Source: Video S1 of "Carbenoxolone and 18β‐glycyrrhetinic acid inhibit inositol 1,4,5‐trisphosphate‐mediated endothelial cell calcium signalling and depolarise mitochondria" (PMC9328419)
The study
The authors image calcium signalling in the endothelium of intact rat mesenteric resistance arteries, cut open and pinned flat (en face), and test how two drugs widely used as gap junction blockers, carbenoxolone and 18β-glycyrrhetinic acid, affect it.

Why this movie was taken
It belongs to the control experiments without blockers. The same field of endothelial cells was stimulated twice with acetylcholine (ACh, 50 nM), a muscarinic receptor agonist. Upper panel: repeat 1; lower panel: repeat 2, taken 30 min later. Grey is the calcium indicator dye Cal-520 (5 µM) loaded into the endothelial cells; green overlay is calcium activity computed from the dye signal (the exact calculation for the overlay is not stated). Each recording has a 30 s baseline before ACh. The green label "ACh" is absent in the first frame and present in the last, so it probably marks the ACh period. Widefield fluorescence, recorded at 10 Hz; printed clock runs from 0.0 to 99.8 s. Many file frames are duplicates. Scale bar 50 µm.

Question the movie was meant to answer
Does calcium activity in endothelial cells change when ACh is given, in which cells and when, and how do the two recordings compare?

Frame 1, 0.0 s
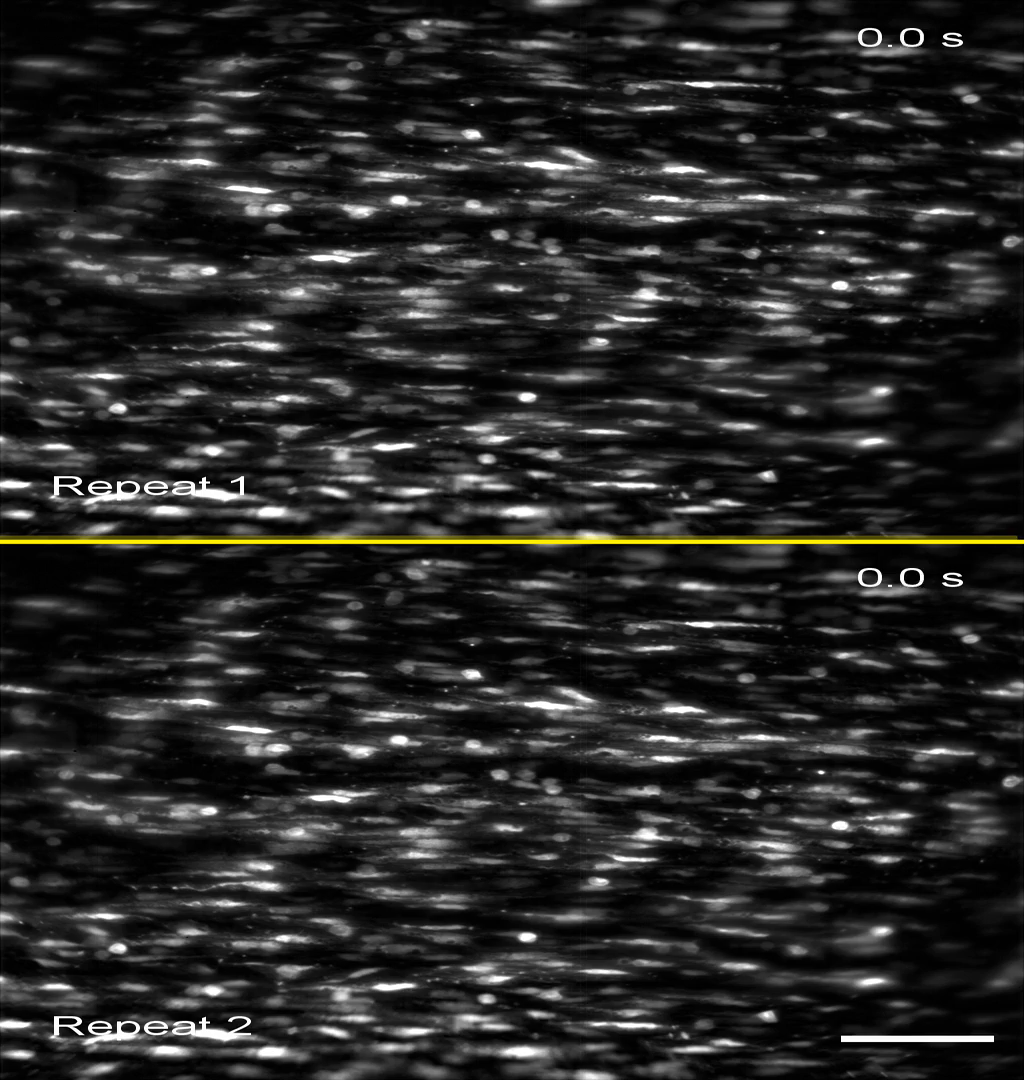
The endothelium of a rat mesenteric artery lies here opened flat, a single layer of cells that senses blood-borne signals and tells the underlying muscle to relax. The cells appear as slender, parallel spindles, the alignment that flow along the vessel normally imposes. In this endothelium, other work shows that ACh acts mainly on M3 receptors: Gq and phospholipase C make IP3, which releases calcium from the endoplasmic reticulum. Calcium then drives nitric oxide synthesis and opens potassium channels whose hyperpolarization relaxes the muscle. Gap junctions couple neighbours, and cells differ in ACh sensitivity, so a low dose such as 50 nM could recruit some cells before others. This control asks whether the same cells respond alike twice, before any blocker is tested.

Both recordings are now at baseline, with no ACh label and no calcium-activity overlay. That fits a quiet layer, though one frame cannot exclude spontaneous events. Cal-520 brightness varies between cells, but with a single-wavelength dye this probably reflects loading, cell thickness and focus as much as resting calcium. The scattered round, bright bodies may be rounded or damaged cells. The grey cells are the same picture in both panels, so they map where cells lie but cannot show whether the layer or its dye changed over the 30 min.

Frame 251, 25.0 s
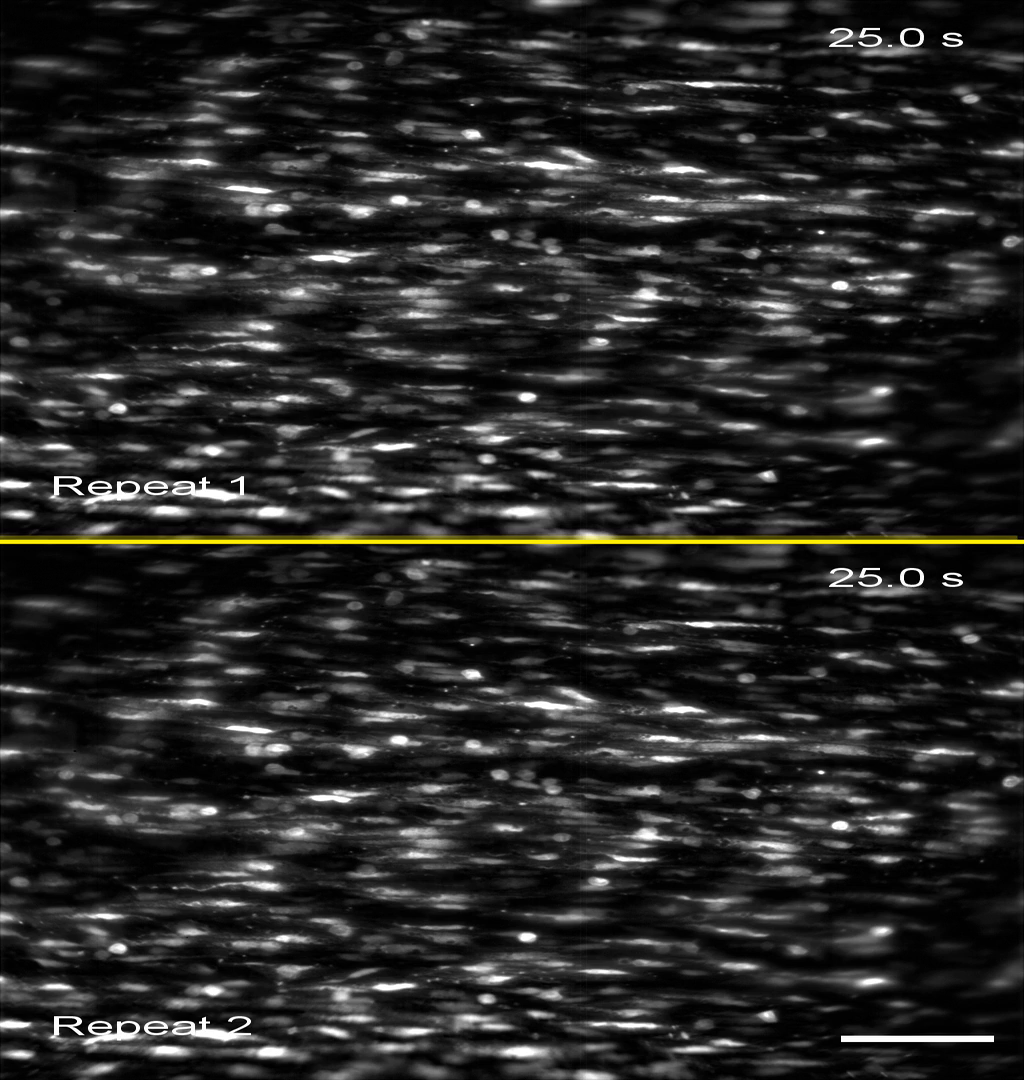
The endothelium stays at rest through the first 25 s of both recordings: no cell gains a calcium-activity overlay, and the ACh label is still absent. This strengthens the earlier reading of a quiet layer. Without agonist, IP3 is probably too low to open many endoplasmic reticulum channels, while pumps return leaked calcium to the store or out of the cell. Very local spontaneous releases occur in unstimulated rat mesenteric endothelium in other work, lasting about a second and covering a small part of a cell [PMC6341391], so they could still have fallen below what the overlay registers.

The second baseline is as calm as the first, so the earlier ACh exposure left no obvious lingering activity after 30 min. Whether the stores and receptors recovered fully can only be judged from the next response. Only the overlay reports calcium over time here. The grey cells are a still picture, so their steady brightness says nothing about resting calcium, and any slow drift in it would go unseen.

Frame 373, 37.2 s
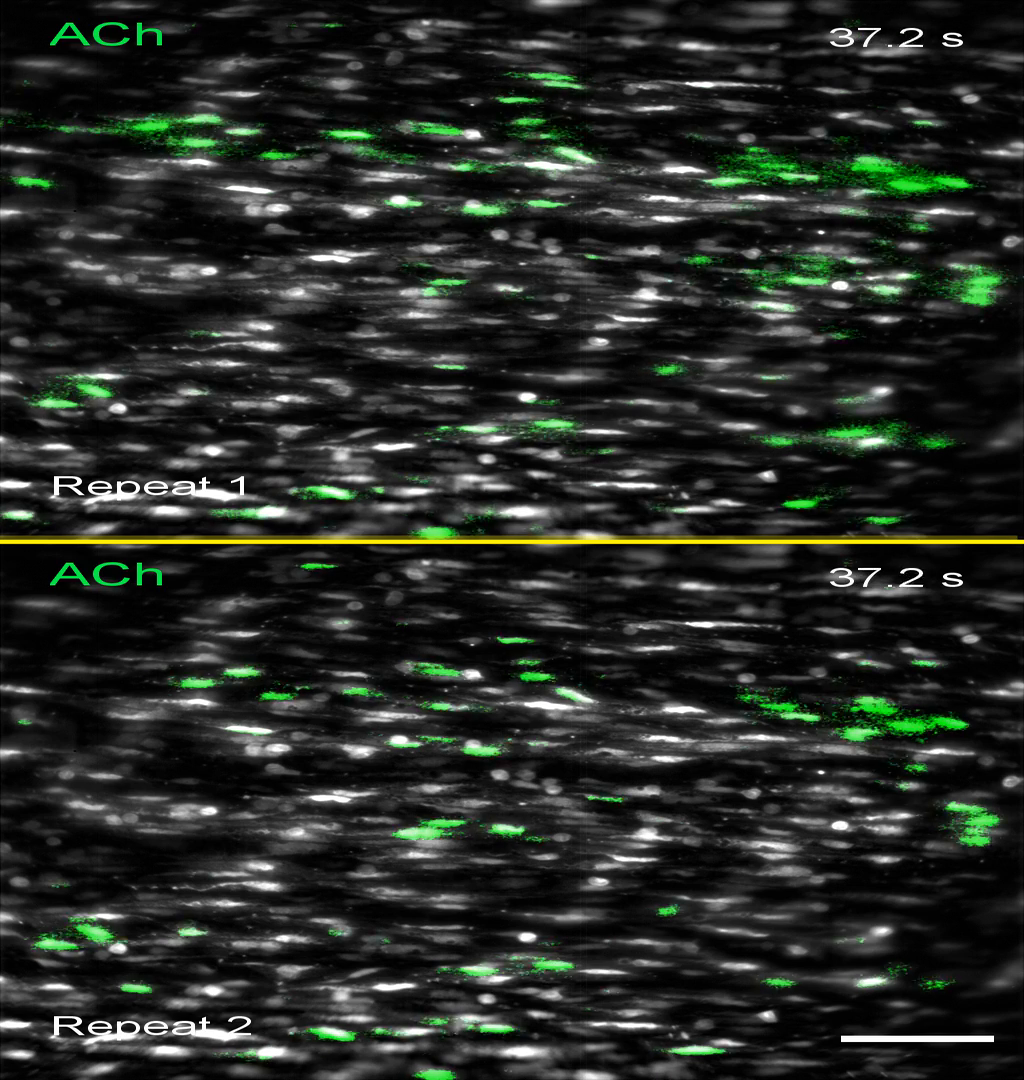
ACh now triggers calcium rises in a scattered subset of endothelial cells. In repeat 1 one cell is faintly active at 33.2 s and about four widely spaced sites by 34.8 s, just before the label appears at 35.0 s; repeat 2 starts at about 35 s. As the stated baseline ends at 30 s, early ACh arrival is the likelier cause, though spontaneous events are possible. By 37.2 s about 40 of the cells measured are active in each repeat. This steep recruitment fits IP3 reaching a threshold at which calcium promotes its own release from the store.

Activity starts in cells far apart, which argues against one wave from a single source and favours cell-to-cell differences in sensitivity; in other arterial endothelium, the most ACh-sensitive regions carry more M3 receptors [PMC4836367]. Clusters then appear, from shared sensitivity or spread between neighbours; widefield blur probably widens them. The brightest cells cannot be judged, because the overlay barely shows on them.

Many of the same cells respond in both repeats, suggesting sensitivity is a lasting property. Repeat 1 starts slightly ahead, but unevenly: some first responders start within 0.2 s of each other in the two repeats, others a second or more apart.

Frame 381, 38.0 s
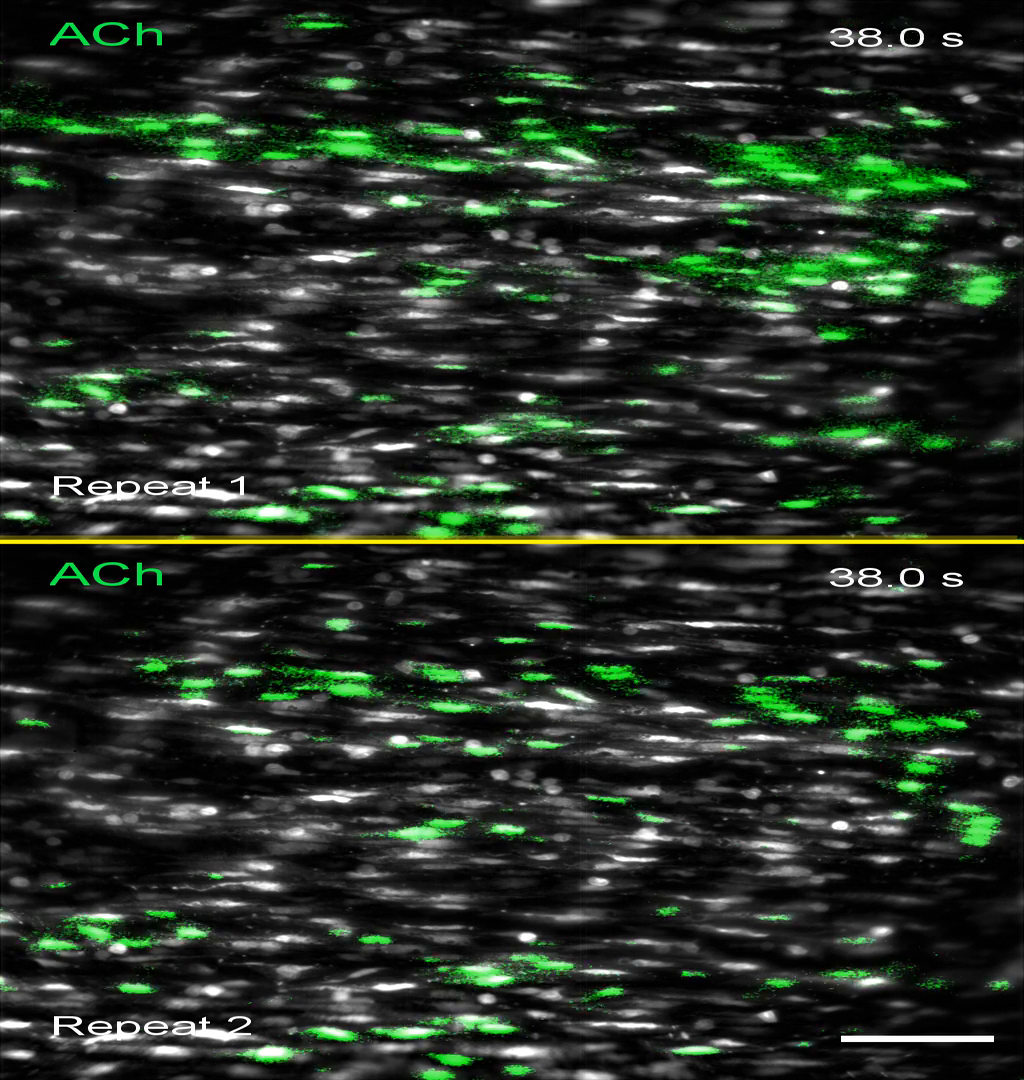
The ACh response is still in its recruitment phase: more endothelial cells cross threshold within 0.8 s, and most early responders stay active. Activity grows in two ways. New cells switch on away from active neighbours, as expected if each cell reaches its own IP3 threshold. Existing clusters also fill in at their edges: in repeat 1 the right-hand groups enlarge and a row of cells along the vessel axis nearly joins up, while in repeat 2 newly active cells begin to bridge two right-hand clusters. This could be IP3 or calcium passing through gap junctions, or neighbours of similar sensitivity firing slightly later; widefield blur adds to the diffuse halos.

Many cells respond in both repeats, but not in identical order. A lower right-of-centre cell was active by 37.2 s in repeat 2 but only later in repeat 1, while a large right-of-centre group in repeat 1 remains mostly silent in repeat 2. A uniformly later ACh arrival therefore cannot explain the difference; local delivery or cell-level variability probably contributes.

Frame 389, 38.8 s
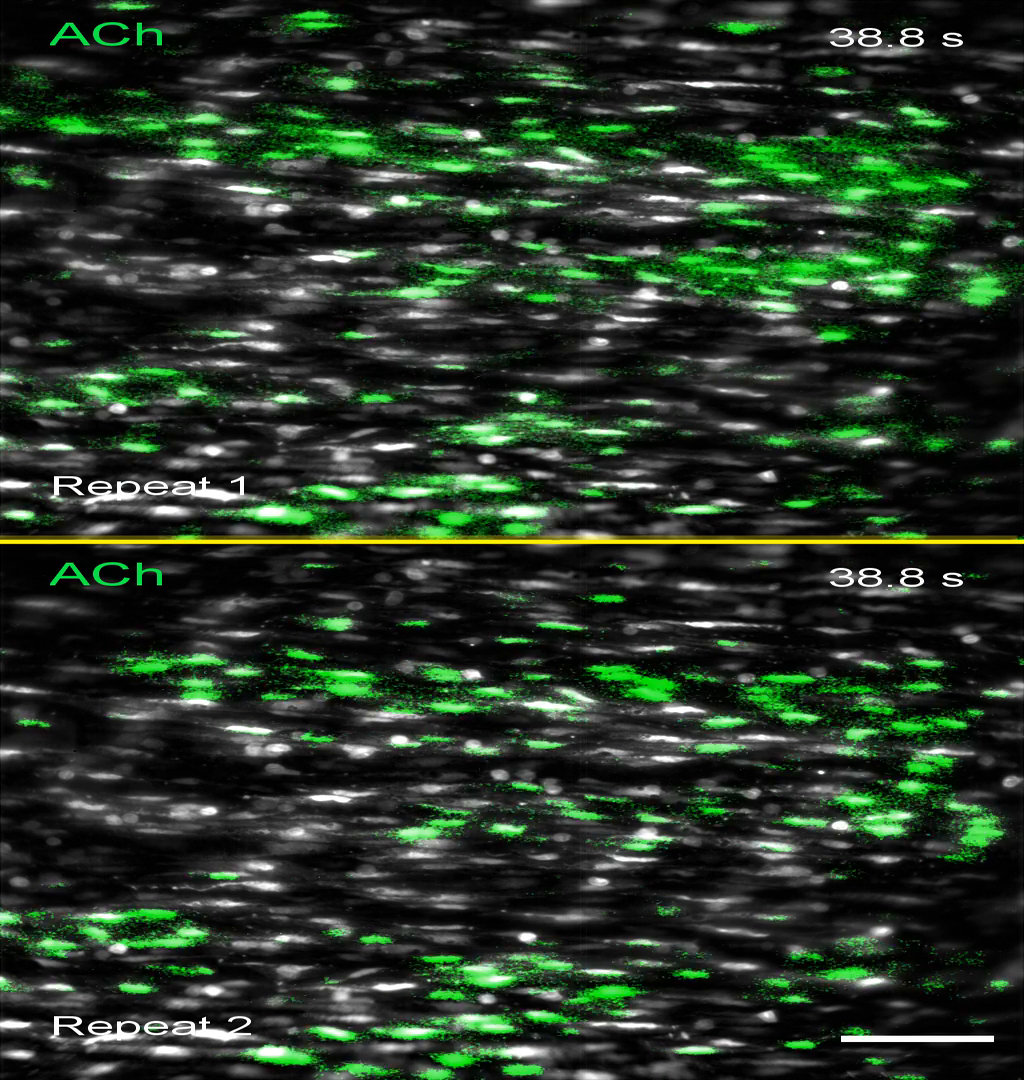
Calcium signalling keeps spreading through the endothelium, and repeat 2 is now filling in places that repeat 1 reached first. The right-of-centre group that was mostly silent in repeat 2 at 38.0 s begins to switch on by 38.8 s, along with several cells in the middle of the field. Its cells were therefore late, by roughly a second, rather than unresponsive. Slower local ACh arrival or slower IP3 build-up could both cause it.

In repeat 2, a cell directly beside an active one in the upper centre switches on by 38.4 s, and both remain active. This fits a signal crossing the shared border, but also two neighbours reaching threshold independently. In both repeats, other cells start away from active clusters, so contact with an active neighbour is not obviously required.

In repeat 1, a few early responders, including one at the left edge, now show weaker overlay, perhaps as calcium release slows and pumps catch up.

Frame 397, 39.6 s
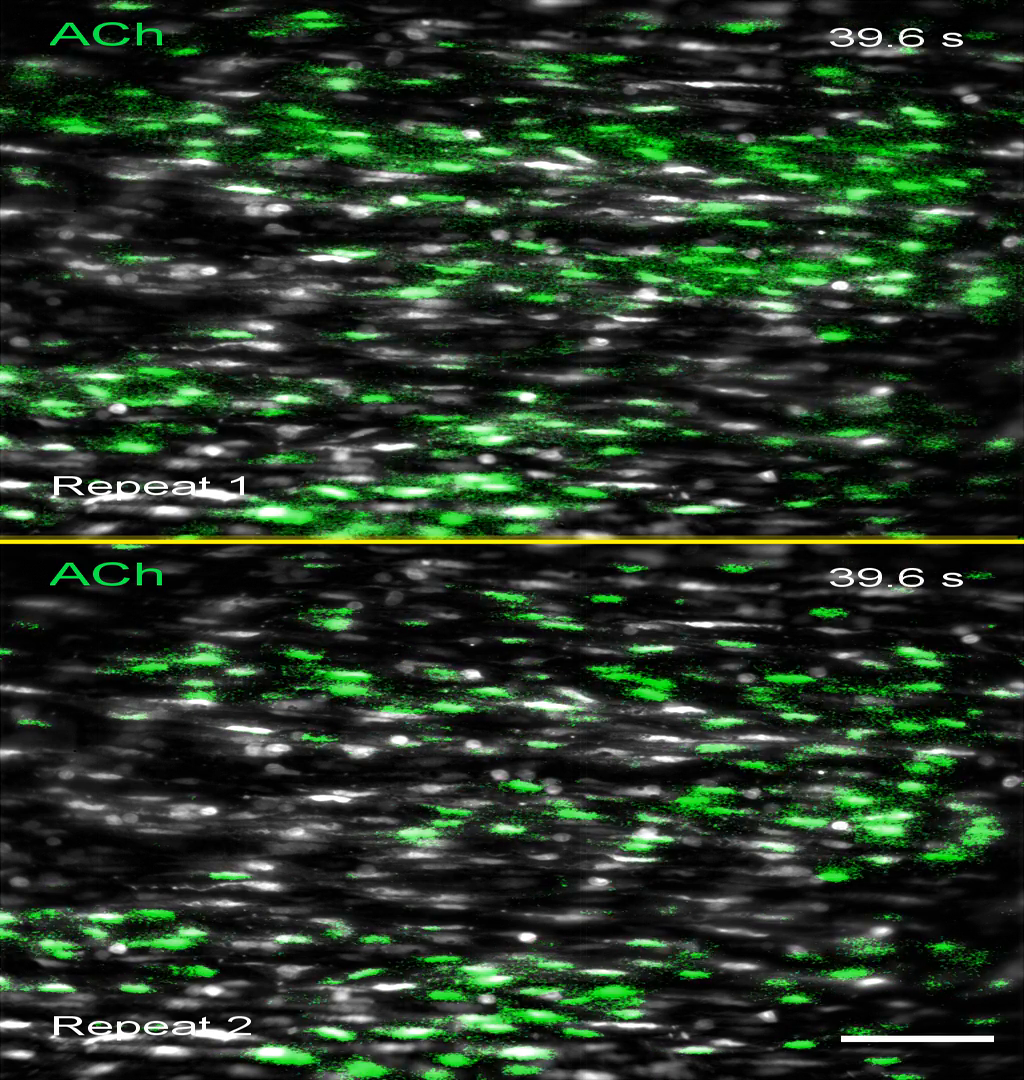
The endothelium is still recruiting cells, and repeat 2 is activating sites that already responded in repeat 1. Right of centre, a small active spot grows into a cluster by 39.6 s, where repeat 1 already had a large active group. A separate cell below it and a few near the upper edge also join at matching positions. Some start with no active cell beside them, so local receptor and IP3 sensitivity probably sets much of the pattern, though the growing cluster could also involve gap-junction spread.

The order is not fixed: the upper-centre pair active by 38.4 s in repeat 2 becomes clearly active in repeat 1 only by 39.6 s. A uniform delay in ACh arrival cannot explain that, but uneven delivery or chance in IP3-receptor opening could.

Part of the upper right-hand group weakens in both repeats while new cells start, suggesting staggered responses; calcium may be falling there or merely rising more slowly. The left-middle region stays mostly inactive in both, consistent with lower sensitivity.

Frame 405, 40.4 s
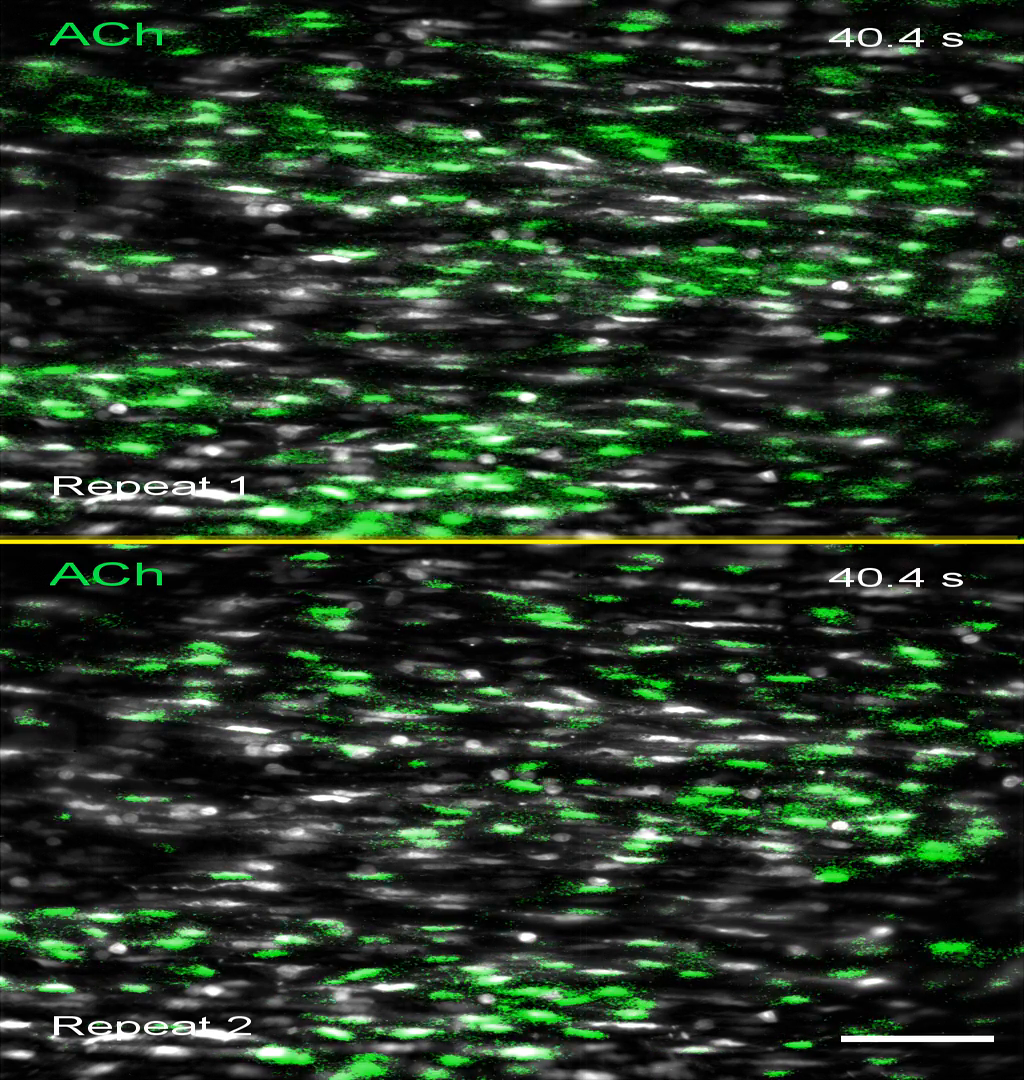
The endothelium reaches its largest simultaneous response here, at about 39.6 to 40.4 s in both repeats. The overlay covers roughly 29% of the field in repeat 1 and 16% in repeat 2, and from now on activity is ending in early cells about as fast as it begins in late ones. In repeat 2, the cell pair in the upper centre loses much of its overlay by 40.4 s, while cells switch on at the right edge and in the mid-left, away from any strong cluster. In repeat 1, overlay thins in parts of the large right-of-centre group and the upper-left groups. Probably release slows as high calcium closes IP3 receptors and stores partly empty, while pumps clear the cytosol. Much of repeat 1's greater extent is diffuse signal around the cells; it has about 137 measured cells active against 107, so out-of-focus spread inflates the difference.

Near the right edge in repeat 2, a curved group weakens as a cell beside it intensifies. This could be a signal crossing their border or staggered independent responses.

A left-middle cell is now clearly active in repeat 1, and the matching cell is starting in repeat 2, so this region contains late responders.

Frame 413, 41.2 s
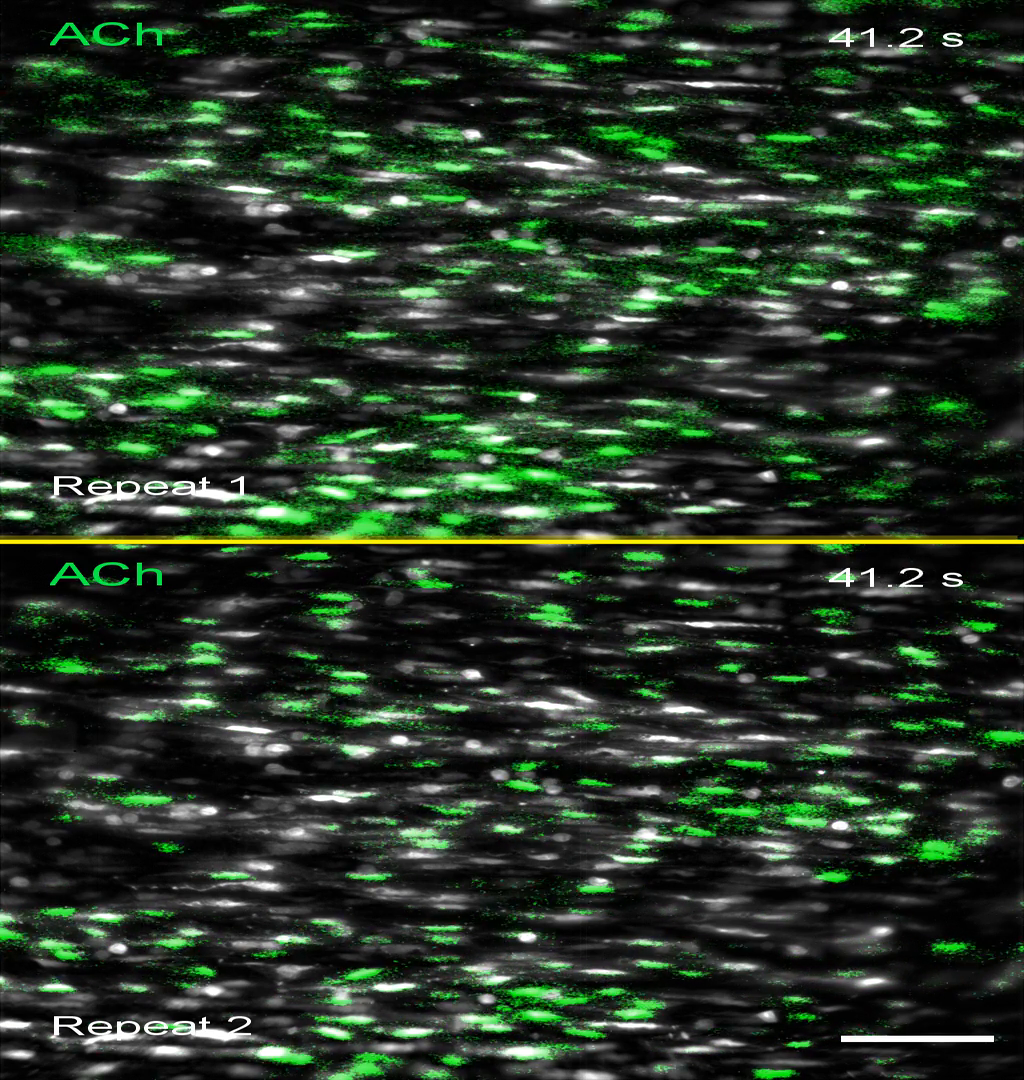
The endothelium's late-responding regions are now joining in as earlier groups keep fading. In the left-middle region of repeat 1, a lead cell active from about 40.0 s is joined by its neighbour at about 40.6 s, then by a patch beyond it at about 41.0 s. A fainter patch at the left edge appears at that same moment rather than after it, so this is not a simple front passing from cell to cell. Calcium or IP3 crossing gap junctions and neighbours with graded sensitivity both remain possible. In repeat 2 the matching lead cell becomes active at about 40.6 s, but its neighbours barely respond so far, so one active cell does not promptly recruit those beside it. Two small sites near it had already begun on their own by 40.4 s.

Near the right edge, repeat 1 now follows repeat 2: the cell beside the curved group switches on, as it did earlier in repeat 2, and so does a separate cell below. The same local order in both repeats suggests either a recurring route of spread or stable differences in sensitivity. Repeat 2 leading here again argues against a uniform delay.

Meanwhile, overlay thins in the right-of-centre groups of both repeats, while isolated upper-left and top-edge cells join in repeat 2.

